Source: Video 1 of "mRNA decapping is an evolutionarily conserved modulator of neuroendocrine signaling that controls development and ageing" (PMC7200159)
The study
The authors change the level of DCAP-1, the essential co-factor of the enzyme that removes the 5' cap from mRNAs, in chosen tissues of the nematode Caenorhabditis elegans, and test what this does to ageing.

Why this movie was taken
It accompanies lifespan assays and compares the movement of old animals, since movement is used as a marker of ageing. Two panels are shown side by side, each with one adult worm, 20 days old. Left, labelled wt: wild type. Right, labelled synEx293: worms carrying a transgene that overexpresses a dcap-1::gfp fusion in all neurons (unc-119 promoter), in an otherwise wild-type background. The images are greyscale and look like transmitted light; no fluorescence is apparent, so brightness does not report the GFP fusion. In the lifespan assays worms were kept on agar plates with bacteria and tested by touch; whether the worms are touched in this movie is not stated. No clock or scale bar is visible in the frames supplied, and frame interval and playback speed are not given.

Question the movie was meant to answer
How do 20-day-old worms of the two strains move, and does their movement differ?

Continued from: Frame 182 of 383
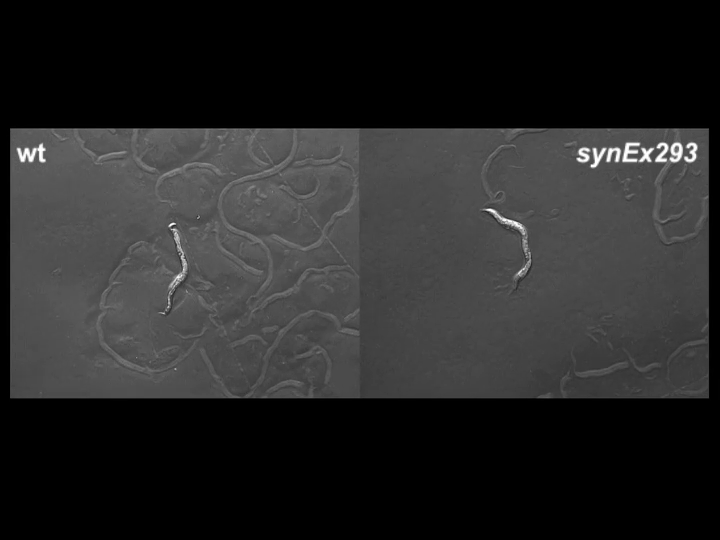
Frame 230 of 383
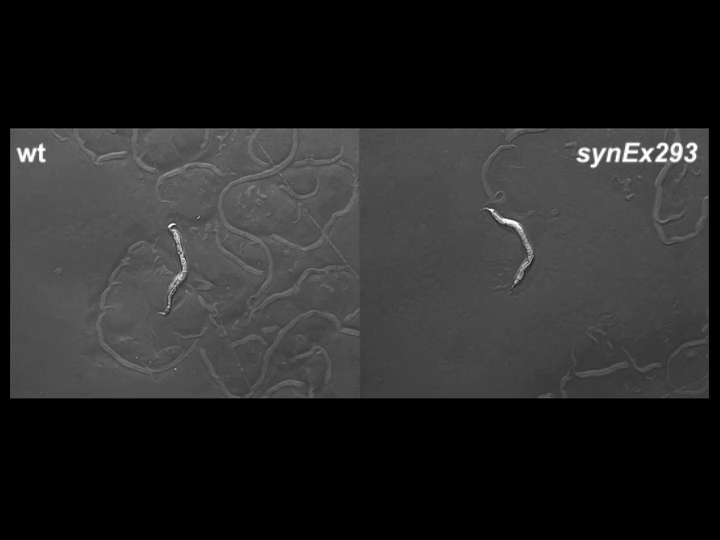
The synEx293 worm's motor circuit is still active long after the second touch, but it only reshapes the body and does not move it. The scuffed end draws back a little after frame 182, staying slightly short until about frame 222, then pushes out among the scuffs again by frame 230. Meanwhile the bend behind it sharpens by about frame 206, and the shoulder nearer the displaced end smooths into a broader arc. A small opposite curve persists beside the displaced tip, which stays put. With no pick present, opposing body-wall muscles are probably contracting and relaxing in different regions, too weakly or with too little coordination to push the body free. This is slower than the earlier extension and looks increasingly spontaneous, though lingering touch arousal remains possible. The displaced end's narrow taper again fits a tail.

The wild type's head makes a clear, reversible movement of its own. Its hooked tip straightens and points outward from about frame 196 to 214, a swing of roughly 20 degrees or more, then curls back by about frame 226. Nothing touches the worm, and passive recoil would not go out and return, so head muscle and its motor neurons must still work. The body behind only continues its slow opening, so activity is confined to the head.

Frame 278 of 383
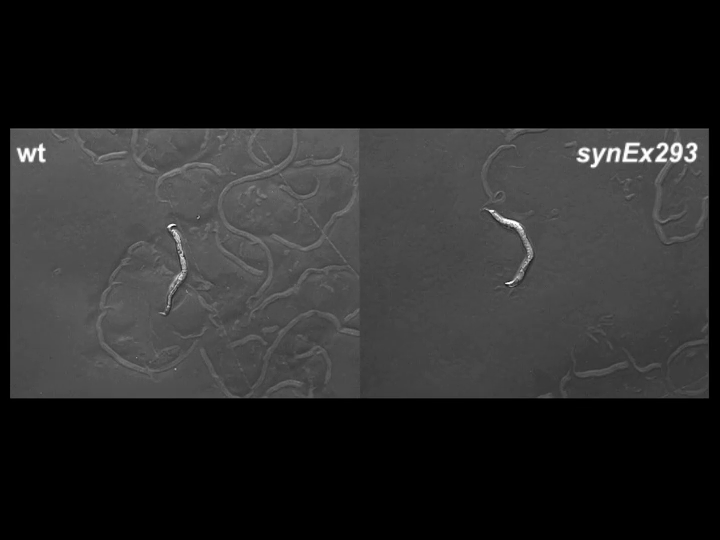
The synEx293 worm's motor circuit is still active, but its output is now mostly a local swing rather than a wave along the body. The scuffed end swings sideways by frame 238, toward the inner side of the body's curve, leaving one scuff and coming to lie along another. It then holds that posture with little change through about frame 270, before curling slightly more by frame 278 as the bend behind it softens a little. Body-wall muscle on the inner side near this end is probably contracting and then holding tone.

Moving between existing scuffs directly supports the earlier guess that this end makes them, and fits slow head sweeps driven by nerve-ring motor neurons. The displaced tip stays put, so the worm gains no ground. With no new touch in view, spontaneous drive becomes more likely.

The wild type keeps its shape and place, adding no evidence of active movement.

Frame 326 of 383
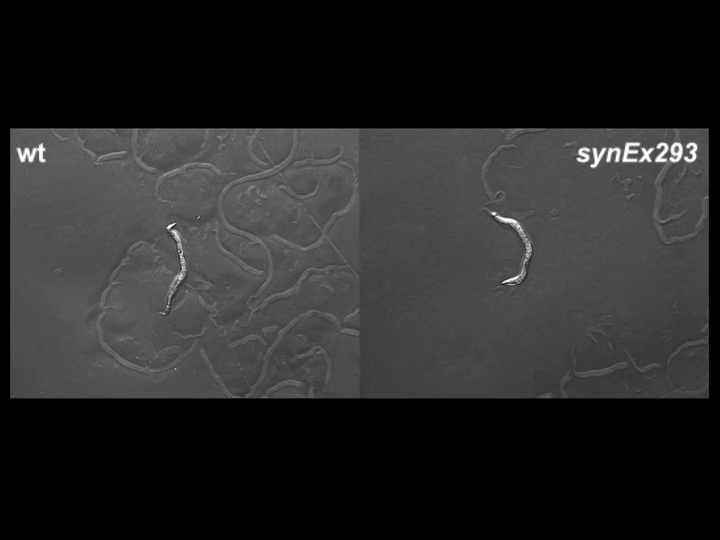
The synEx293 worm's motor circuit is still driving slow bends, and they now probably produce a slight creep forward. The scuffed end curls gradually into a deeper hook, most pronounced by about frames 310–318, then opens faster by frame 326 and reaches further out along the scuffs. Muscle on the inner side of the hook probably contracts, then relaxes as the opposite side takes over. Meanwhile the midbody bend rounds into a smoother arc, and the bright part of the displaced end draws a little way along the body axis, leaving a pale point behind it that could be groove or the thin tail tip.

If the scuffed end is the head, this is forward movement, but only a few percent of a body length. With no pick in view, spontaneous drive remains most likely.

The wild type's head moves again, more weakly: its hooked tip opens slowly from about frame 300 to 326 without any touch. The body behind it keeps its posture and place. The difference between these two worms is therefore one of extent, with head and body active in the synEx293 worm and only the head in the wild type.

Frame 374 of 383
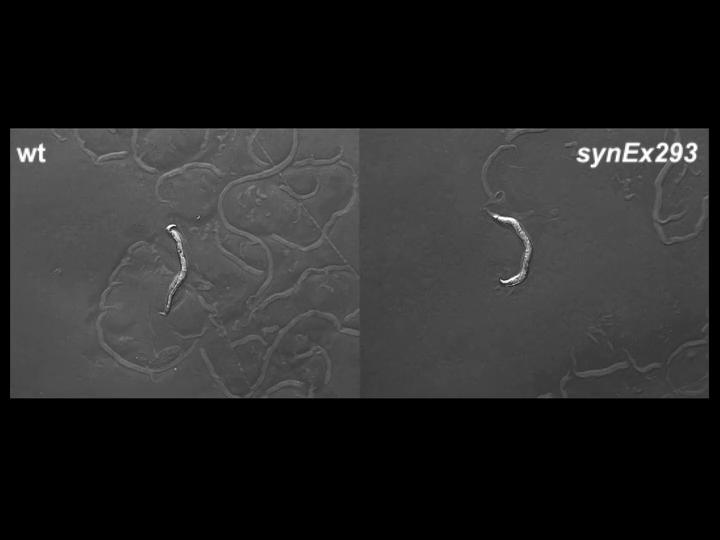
The synEx293 worm's motor circuit completes another slow head-sweep-like cycle, and its body creeps a little further forward. From frame 326 to 342 the scuffed end uncurls and pushes out along an existing scuff. It pauses there to about frame 350, then draws back and curls the opposite way, hooking toward the inner side of the body's curve by frame 374. Muscles on opposite sides are probably contracting in turn, and the return to an old scuff again fits a head that made these marks.

The bright part of the displaced end keeps sliding along the body axis by a few percent of a body length, leaving the pale point longer. This gradual drift supports the earlier creep, although the pale point could still be thin tail. The midbody changes little, so propulsion remains weak.

The wild type's head curls back by about frame 350 and then holds its hook, completing a second small, untouched out-and-back movement. Its body keeps its posture and place. With one worm per strain, the contrast shows wider and stronger motor activity in the synEx293 worm, without showing crawling or locating the wild type's weakness, although its head muscle evidently still responds.

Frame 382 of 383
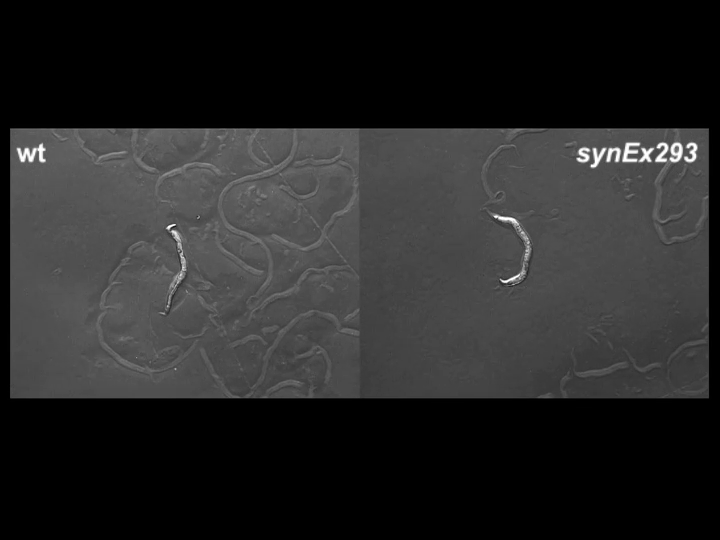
The synEx293 worm changes neither posture nor position over these last few frames, so it ends the movie in a pause between slow bends. Its scuffed end stays hooked toward the inner side of the body's curve, and its bright displaced end shows no further creep. It has held such postures before and then moved again, so this probably reflects intermittent motor drive with sustained muscle tone, or simply a body resting in the agar film, rather than loss of motor function.

The wild type's body also keeps its bend, while its hooked head tip begins to open slightly, perhaps the start of another small head movement. Across the movie, the synEx293 worm bends its head and body repeatedly and probably creeps slightly, while the wild type moves little besides its head. That fits extra neuronal DCAP-1 preserving body movement in old age, but one worm per strain cannot establish it, nor show whether sensing, neuronal output or muscle differs.

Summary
In *C. elegans*, touch receptor neurons and command interneurons drive motor neurons, which contract opposing body-wall muscles in alternating waves; in old age transmitter release falls first and muscle weakens later (PMC3895751). Before contact, neither 20-day-old worm crawled (frames 1–40). A pick pressed each worm twice, on the posterior half if the heads are read correctly: wild type at about frames 43–55 and 91–114, synEx293 at about 45–60 and 98–116. Kinks formed under load and partly or wholly relaxed on release, so most of this bending was probably passive. The synEx293 worm added a bend behind its probable head from about frame 52, which kept deepening after release, then swept its head (about 86–94), mostly before the second contact. After its second release it bent its midbody (frame 134), carried a bend from the head toward the midbody (158–182), and made slow head sweeps to frame 374. It probably crept forward a few percent of its length (about 280–374), then paused. The wild type showed no escape, but its probable head uncurled under the second push (101–105), bent slowly to the opposite side (to about 180), and twice opened and re-curled untouched (196–226, 300–350).

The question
The movie answers partly. Both worms still move, but to different extents: the synEx293 worm bends head and midbody repeatedly without the pick (frames 67, 134, 182, 230–374), while the wild type moves little but its head, apart from a slow opening of the bend left by the push. Between frames 130 and 382, image change over the body was roughly two to five times greater in the synEx293 worm. Neither crawls, and most late movement looks spontaneous, so a touch-evoked escape is not shown. The contrast fits neuronal DCAP-1 overexpression preserving body movement in old age. However, one worm per strain cannot establish a strain difference, because old siblings vary widely, and the movie cannot tell whether sensing, neuronal output or muscle differs.

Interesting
1. The synEx293 worm sends a bend from its probable head toward its midbody but barely advances (frames 158–182). Neuronal patterning may outlast muscle force, or the body may stick to the agar. The bend is fairly clear, the cause uncertain. Imaging calcium in motor neurons and muscle, and testing swimming in liquid, would separate these.

2. Head movement persists in both worms while the body hardly travels: the synEx293 head returns to existing scuffs (238–278, 326–350), and the wild-type head opens and re-curls (196–226, 300–350). Head circuits or muscles may age more slowly than those of the body. The movements are clear; head identity rests on the pale stretch ahead of the gut and the tapered opposite end. Higher magnification could confirm the pharynx, and muscle calcium could be compared along the body.

3. The wild type recovers its curve after the first push but keeps an S-shaped bend after the second, which opens only slowly and partly from frame 115 onward. The stronger push, agar adhesion, altered cuticle or internal pressure, or muscle tone could explain this. The retained shape is clear, its cause a guess. Calibrated indentation of paralysed and unparalysed worms of several ages would test it.

